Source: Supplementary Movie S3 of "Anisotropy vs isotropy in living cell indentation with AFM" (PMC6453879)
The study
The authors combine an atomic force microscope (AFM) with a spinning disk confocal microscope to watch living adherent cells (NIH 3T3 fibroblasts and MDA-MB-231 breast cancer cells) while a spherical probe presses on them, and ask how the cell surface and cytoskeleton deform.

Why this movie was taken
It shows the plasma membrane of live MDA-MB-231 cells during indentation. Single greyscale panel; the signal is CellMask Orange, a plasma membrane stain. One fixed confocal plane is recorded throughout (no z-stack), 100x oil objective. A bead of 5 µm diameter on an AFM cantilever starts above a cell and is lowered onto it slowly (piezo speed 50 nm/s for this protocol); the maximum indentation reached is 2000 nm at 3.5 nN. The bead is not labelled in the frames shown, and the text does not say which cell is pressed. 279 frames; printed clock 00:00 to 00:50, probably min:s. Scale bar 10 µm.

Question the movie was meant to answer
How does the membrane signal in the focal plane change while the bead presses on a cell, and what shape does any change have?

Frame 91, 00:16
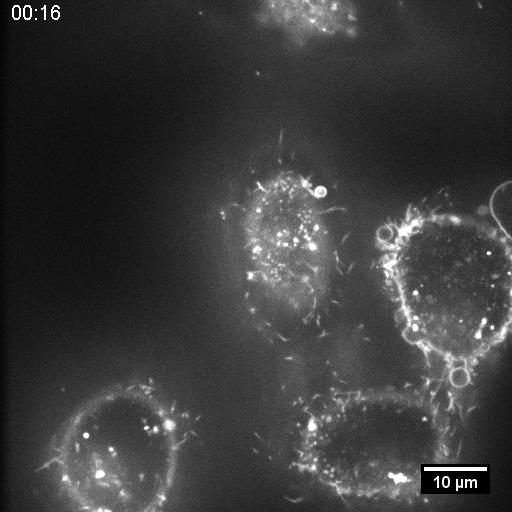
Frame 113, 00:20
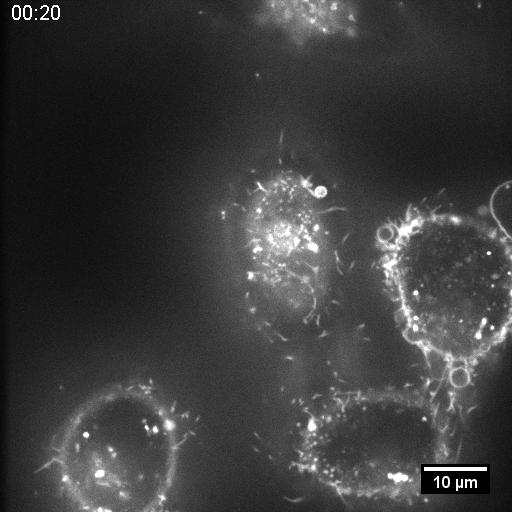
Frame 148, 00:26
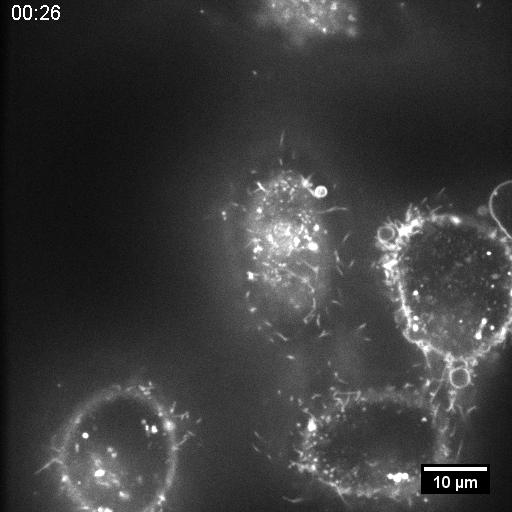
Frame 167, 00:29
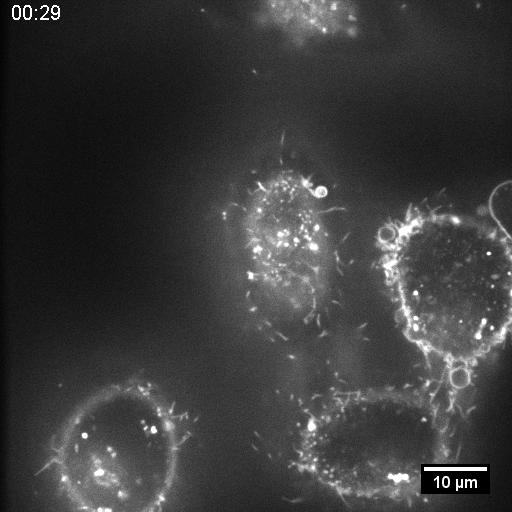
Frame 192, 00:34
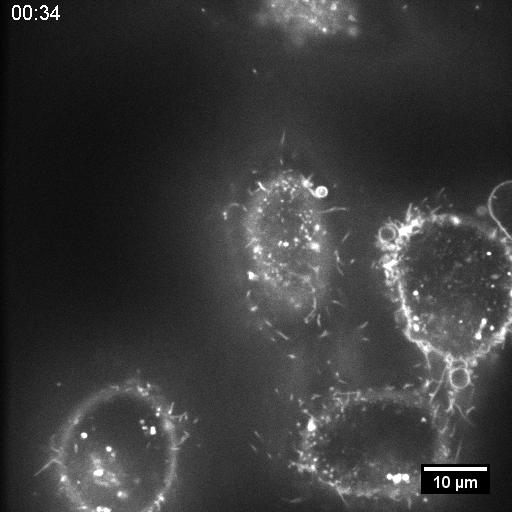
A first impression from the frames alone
Intracellular puncta lying in the bead's path vanish under it and return to nearly the same place. Seen: the pair is in focus before the press, over dim interior. It is buried in the bright patch, lies within the dark core at about 00:22-00:24, and reappears as a pair at almost the same position by 00:29-00:34. Inference: because the overlying membrane was above the plane at the start, the pair is probably intracellular (endosomes or similar). If the dark core is the bead, these bodies were pushed down by roughly the dimple depth and then came back, instead of flowing sideways out of the way. That would mean the cytoplasm under the bead is tied to an elastic scaffold that remembers lateral position over seconds. It is stronger evidence for elastic recovery than the membrane's return alone, because it concerns cell content. The paper's question as stated concerns the surface and cytoskeleton.

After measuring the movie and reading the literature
Spots under a pressing bead return to place
In one pressed cell, two bright spots just under the surface leave the focal plane as a bead presses and come back, as it lifts, to within about 0.1 micrometre of their old place relative to their neighbours.

The cause proposed by the first reader, an elastic scaffold in the cytoplasm, could not be tested: there is no hold, no drug, no z-stack of this press and no force curve for it. What can be tested is the return itself, and that holds in the one pressed cell.

Before the bead arrives, two bright spots sit about 1 µm apart in the middle of the central cell, in focus over a dim interior. From about frame 75 they fade. Other bright spots and then a bright patch, most likely membrane, come into the plane where they were. By frame 131 the pair has no contrast and the site is a dark disc about 4.4 µm wide, where Fig. 3h marks the bead. On release everything runs backwards and both spots are back by about frame 175.

The returning pair matches the original at 0.96, against 0.72 for the next best place. Across the press it moved 1.40 px while seven neighbouring patches moved 0.89 ± 0.31 px with the drifting cell. The excess, about 80 nm, is 1.6 SD: not distinguishable from zero, though larger than in two of three no-press intervals. At deeper, matched points of press and release there is no excess (0.60 vs 0.61; 0.28 vs 0.42 px). Two spots that enter from above do the same. The release is not a copied clip.

Optical hiding is unlikely, since the bead comes from above (Fig. S3B) and other spots are carried into and out of the plane. Glare hides the pair for some frames. The pair is probably just under the membrane, because the bright patch arrives after it starts to leave; without a label a surface fold is possible.

Press and release are symmetric to about one frame. That fits elasticity, but also a surface that follows the bead: slow viscous flow brings particles back when its boundary retraces its path. A protocol-2 example force curve hints at adhesion (Fig. S11C), while the MDA-MB-231 example does not clearly. The pair could also ride on an elastic cortex, whose actin pattern returns in S2 (0.98), or on the nucleus. S1 ends before release is complete, so no other movie tests puncta.

The authors state that all deformations were reversible and plot it for the membrane in Fig. S9; Figs 4, 5, S4 and S10 show no after state. PMC5784156 already reports recovery of cytoplasm and nucleus heights after a bead press. What is left is the lateral return of individual bodies: real, one pair in one cell, modest in interest, with cause and depth unknown and the clock doubtful.

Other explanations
Causes of the return (alternatives to the scaffold, 0.3):
1. Elastic cortex/membrane or nucleus, pair as passenger: 0.45. For: S2 cortex texture returns; dark interior, probably nucleus, below the dimple (Figs S9, S3). Against: nothing here separates it from a scaffold.
2. Bead-driven reversible flow: 0.25. Slow viscous flow retraces particle paths when its boundary does, without elasticity (established physics). For: no detectable lag; negative force on retraction in the protocol-2 example curve (Fig. S11C), though that curve is not from this movie. Against: solid-like rheology of these cells, exponent about 0.13-0.15 (Table S1); the MDA-MB-231 example in Fig. S11A shows force hysteresis without clear adhesion.
Whether the observation is real:
3. Optical masking by the bead: 0.05. Against: bead comes from above (Fig. S3B), and other spots are carried into the plane and out again. For: glare hides the pair around frames 105-115; part of that glare could be bead signal, since a bright bead-like body appears at the dimple in Fig. S4E.
4. Different puncta returning: 0.03. Against: template 0.96 vs 0.72.
5. Surface folds rather than internal bodies: 0.25. Against: brighter membrane arrives later. For: this cell bears many folds and microvilli in the plane.
6. Focus shift or drift: 0.02. Against: surround correlates 0.92-0.99.

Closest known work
NEAREST, opened in passages: PMC5784156, AFM with side-view light sheet on SKOV3 cells. Cytoplasm and nucleus heights before, during and after pressing show no measurable plastic deformation. Same: internal layers recover after a bead press. Left as new: lateral position of individual bodies under the bead, in 1 cell. It also shows bead adhesion moving membrane and nucleus on retraction (fibronectin-coated bead), relevant to rival 2.
PMC6453879 (source, opened in passages and figures): reversible membrane deformation; puncta not tracked.
PMC13008352 (opened in passages): AFM pressing of HeLa cells, surface beads, poroelastic response over seconds; no internal puncta through release in the passages read.
PMC10586080 (opened in passages): prestress from force curves; no tracking of bodies.
PMC7650580 (abstract only): vimentin arrests caveolin-1 vesicles; no pressing.
From memory, not found by search: Rosenbluth et al. 2008, mitochondria tracked during AFM loading; if as recalled it may be closer, so novelty is uncertain.

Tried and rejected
Depth from ring radius: ring exceeds the bead radius (2.78 µm at full depth), so no depth taken. Radial shift of rim puncta at full depth: mixed sign (+1.44, -1.35, -1.52 px) and dominated by rim glare, so the 'pushed sideways and back' reading of neighbours is not used. Brightness steps near frames 20 and 266: broad haze, and dimming of the pressed cell plus haze; could not be assigned to contact or detachment. Printed clock against bead speed: 2000 nm at 50 nm/s needs 40 s, while frames 74-131 take about 10 s on the clock; unresolved, so time scale is uncertain. Gaussian fits in frames 109-151 not used.

